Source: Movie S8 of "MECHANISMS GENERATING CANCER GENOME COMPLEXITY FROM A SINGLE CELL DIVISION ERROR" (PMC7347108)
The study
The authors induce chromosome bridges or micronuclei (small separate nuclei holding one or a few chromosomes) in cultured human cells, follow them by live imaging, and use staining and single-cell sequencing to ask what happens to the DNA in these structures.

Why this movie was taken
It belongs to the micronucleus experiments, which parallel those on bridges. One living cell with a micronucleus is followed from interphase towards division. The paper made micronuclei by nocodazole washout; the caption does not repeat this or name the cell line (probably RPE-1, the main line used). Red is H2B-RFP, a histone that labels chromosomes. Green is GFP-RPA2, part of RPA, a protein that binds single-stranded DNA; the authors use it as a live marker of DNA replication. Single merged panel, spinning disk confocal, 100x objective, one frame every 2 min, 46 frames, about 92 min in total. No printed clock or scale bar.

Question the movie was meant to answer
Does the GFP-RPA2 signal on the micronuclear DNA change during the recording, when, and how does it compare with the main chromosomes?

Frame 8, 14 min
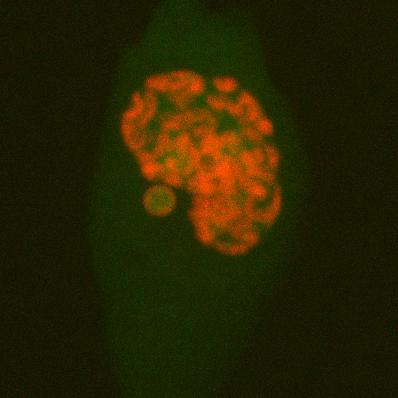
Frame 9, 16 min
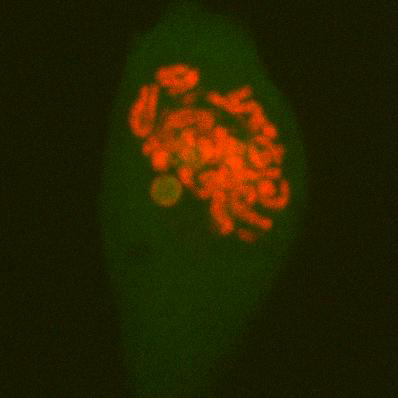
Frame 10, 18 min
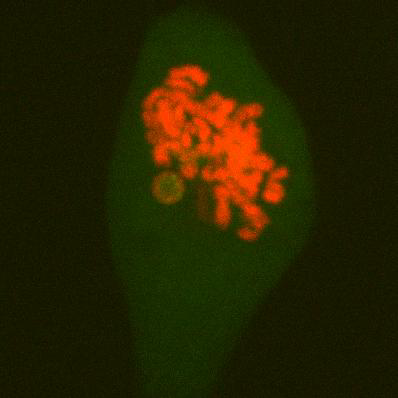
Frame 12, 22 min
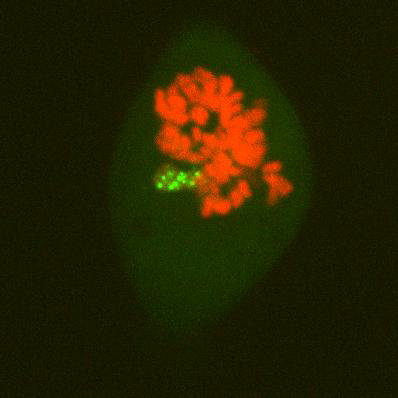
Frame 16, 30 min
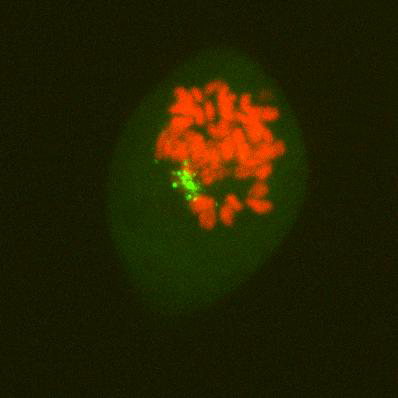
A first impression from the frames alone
Micronuclear DNA loses visible H2B over the same few minutes in which it gains RPA2. At 20 min the round micronucleus still carries a clear diffuse H2B signal with foci inside it. At 22 min a dim, rounded H2B remnant stays on the original side while the RPA2 foci extend toward the chromosomes. By 24-28 min the foci lie in chromatin with little H2B, although the main chromosomes are bright and condensed. Single-stranded DNA cannot hold normal nucleosomes, so exposure on this scale could evict histones. Unwinding or resection might therefore affect a large part of the chromosome rather than scattered forks. The alternative is that the DNA simply spreads out and its H2B falls below detection. The remnant at 22 min may also mean that DNA is pulled out of a partly intact micronuclear shell rather than the whole body collapsing.

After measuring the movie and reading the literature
Micronuclear histone dims as RPA2 arrives
In one dividing cell the histone signal of a micronucleus dims by about a third to a half, without disappearing, in the same two minutes in which RPA2 piles on; this movie cannot tell whether histones are lost or the poorly condensed DNA merely disperses out of view.

First, what could not be settled. Whether histones leave the DNA needs volume-integrated H2B and a DNA dye in the same cell. The movie gives one image per time point, compressed colour and no membrane marker, and shows one micronucleus in one cell.

What is seen is narrower than the first reader wrote. Through prophase the micronucleus keeps a nearly constant H2B signal while the main chromosomes brighten as they condense (124 to 186). It is under-condensed before any RPA2 focus appears. Foci form inside the round body at 20 min and focal RPA2 rises more than fourfold by 22 min. In that step median H2B falls 29% and summed H2B 35% (31-43% across colour corrections; 19-32% by two earlier regions). H2B is still present at 24-26 min at roughly three quarters of its frame-11 median. After that the micronuclear DNA lies against saturated chromosomes and cannot be summed.

Two tests went against my first reading. The H2B area does not grow when measured by one rule (1333 to 1182 pixels), so spreading within the plane is not the explanation. And inside the body, H2B at foci is lower than between them at 24 and 26 min, as a simulation of partial removal predicts, though not at 22 min or 50 min. The gaps are tiny (10-57 pixels) and near bright chromosomes, so this is suggestive only.

Other evidence favours under-condensation. Fig. S16E, the same cell with separate channels, shows a continuous pale H2B body under RPA2 at 8 min, fainter H2B at 32 min and a faint ring at 72 min. The 'remnant' is part of that body. In fixed mitotic cells the micronuclear DNA is also pale with Hoechst in 4 of 4 examples shown (S16A, B, F), so paleness is not specific to H2B; Hoechst would, however, also miss single-stranded DNA. Foci that vanish and return in telophase show that sampling in depth is incomplete.

Dim, dispersed micronuclear H2B is known from PtK1 cells (PMC6505630), and the RPA2 burst is the source paper's result. What is left is a coincidence in time: a partial H2B fall with RPA2 loading. I put dispersal of poorly condensed chromatin at about 60%, partial histone loss at 25% and focal-plane loss alone at 15%. Nothing here extends beyond this cell. The authors' original seven-slice stacks could decide whether the total falls.

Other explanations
(1) Histone loss, at least partial, where single-stranded DNA forms: ~25%. For: the summed fall; interior foci have less H2B than gaps in frames 13 and 14 (37.4 vs 47.4; 35.0 vs 51.4 at bleed 0.19). A simulation with 4:2:0 JPEG gives core/gap 49.9/44.2 for no loss, 32.8/40.5 for half removal, 19.4/37.8 for full removal, so these frames look more like partial loss. Against: frame 12, just after loading, is equal (35.0 vs 33.5), frame 26 is slightly reversed (15.7 vs 13.8), gaps hold only 10-57 px and may include chromosome haze, and the answer depends on bleed. Complete loss in frames 12-14 is disfavoured.
(2) Focal-plane loss alone: ~15%. Foci vanish in frame 43 and return in frame 44; main-chromosome red also falls 2.13 to 1.85 million, frames 11-13. Slice or projection is not stated in the passages read.
(3) Bleaching: <2%; main-chromosome median is 186, then 183.
(4) DNA drawn out of a partly intact shell (can coexist): ~10%. A bulb with tongue is seen; no membrane marker.

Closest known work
PMC6505630 (opened) is nearest: in PtK1 cells the H2B-labelled micronuclear chromosome is dispersed and under-condensed at envelope breakdown, sometimes too dim to image and sometimes through all of mitosis. Same: dim micronuclear H2B beside condensed chromosomes. Differs: no RPA, no abrupt fall described in the passages read, no histone budget. Left as new: only the coincidence, within one 2-min frame, of a partial H2B fall with RPA2 loading, in one cell.
PMC7347108 (source, opened): RPA2 burst and the same cell's H2B panels.
PMC10307639 (passages opened): micronuclear fragments clustered through mitosis with H2B-mCherry; no H2B loss in the passages read.
PMC6265479 (abstract only): histone eviction at yeast breaks.
PMC10322720 (abstract only): histone-mark changes in micronuclei.

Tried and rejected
My first reading, that dilution over a 1.7-fold larger area explains the dimming, is withdrawn: with one rule for all frames the area did not grow. My claim that H2B is at least as strong in foci as around them is also withdrawn: that surround included the body's edge; interior gaps give the opposite in frames 13-14. Component detection failed and was replaced by a ring fit. Bleed 0.27 gave near-zero H2B in late foci; cytosol gives 0.13-0.20, so a range is reported. The focus-level H2B-RPA2 correlation changes sign with bleed and was not used. No consecutive duplicates were flagged. Literature searches found no direct report of histone loss with RPA in micronuclei.

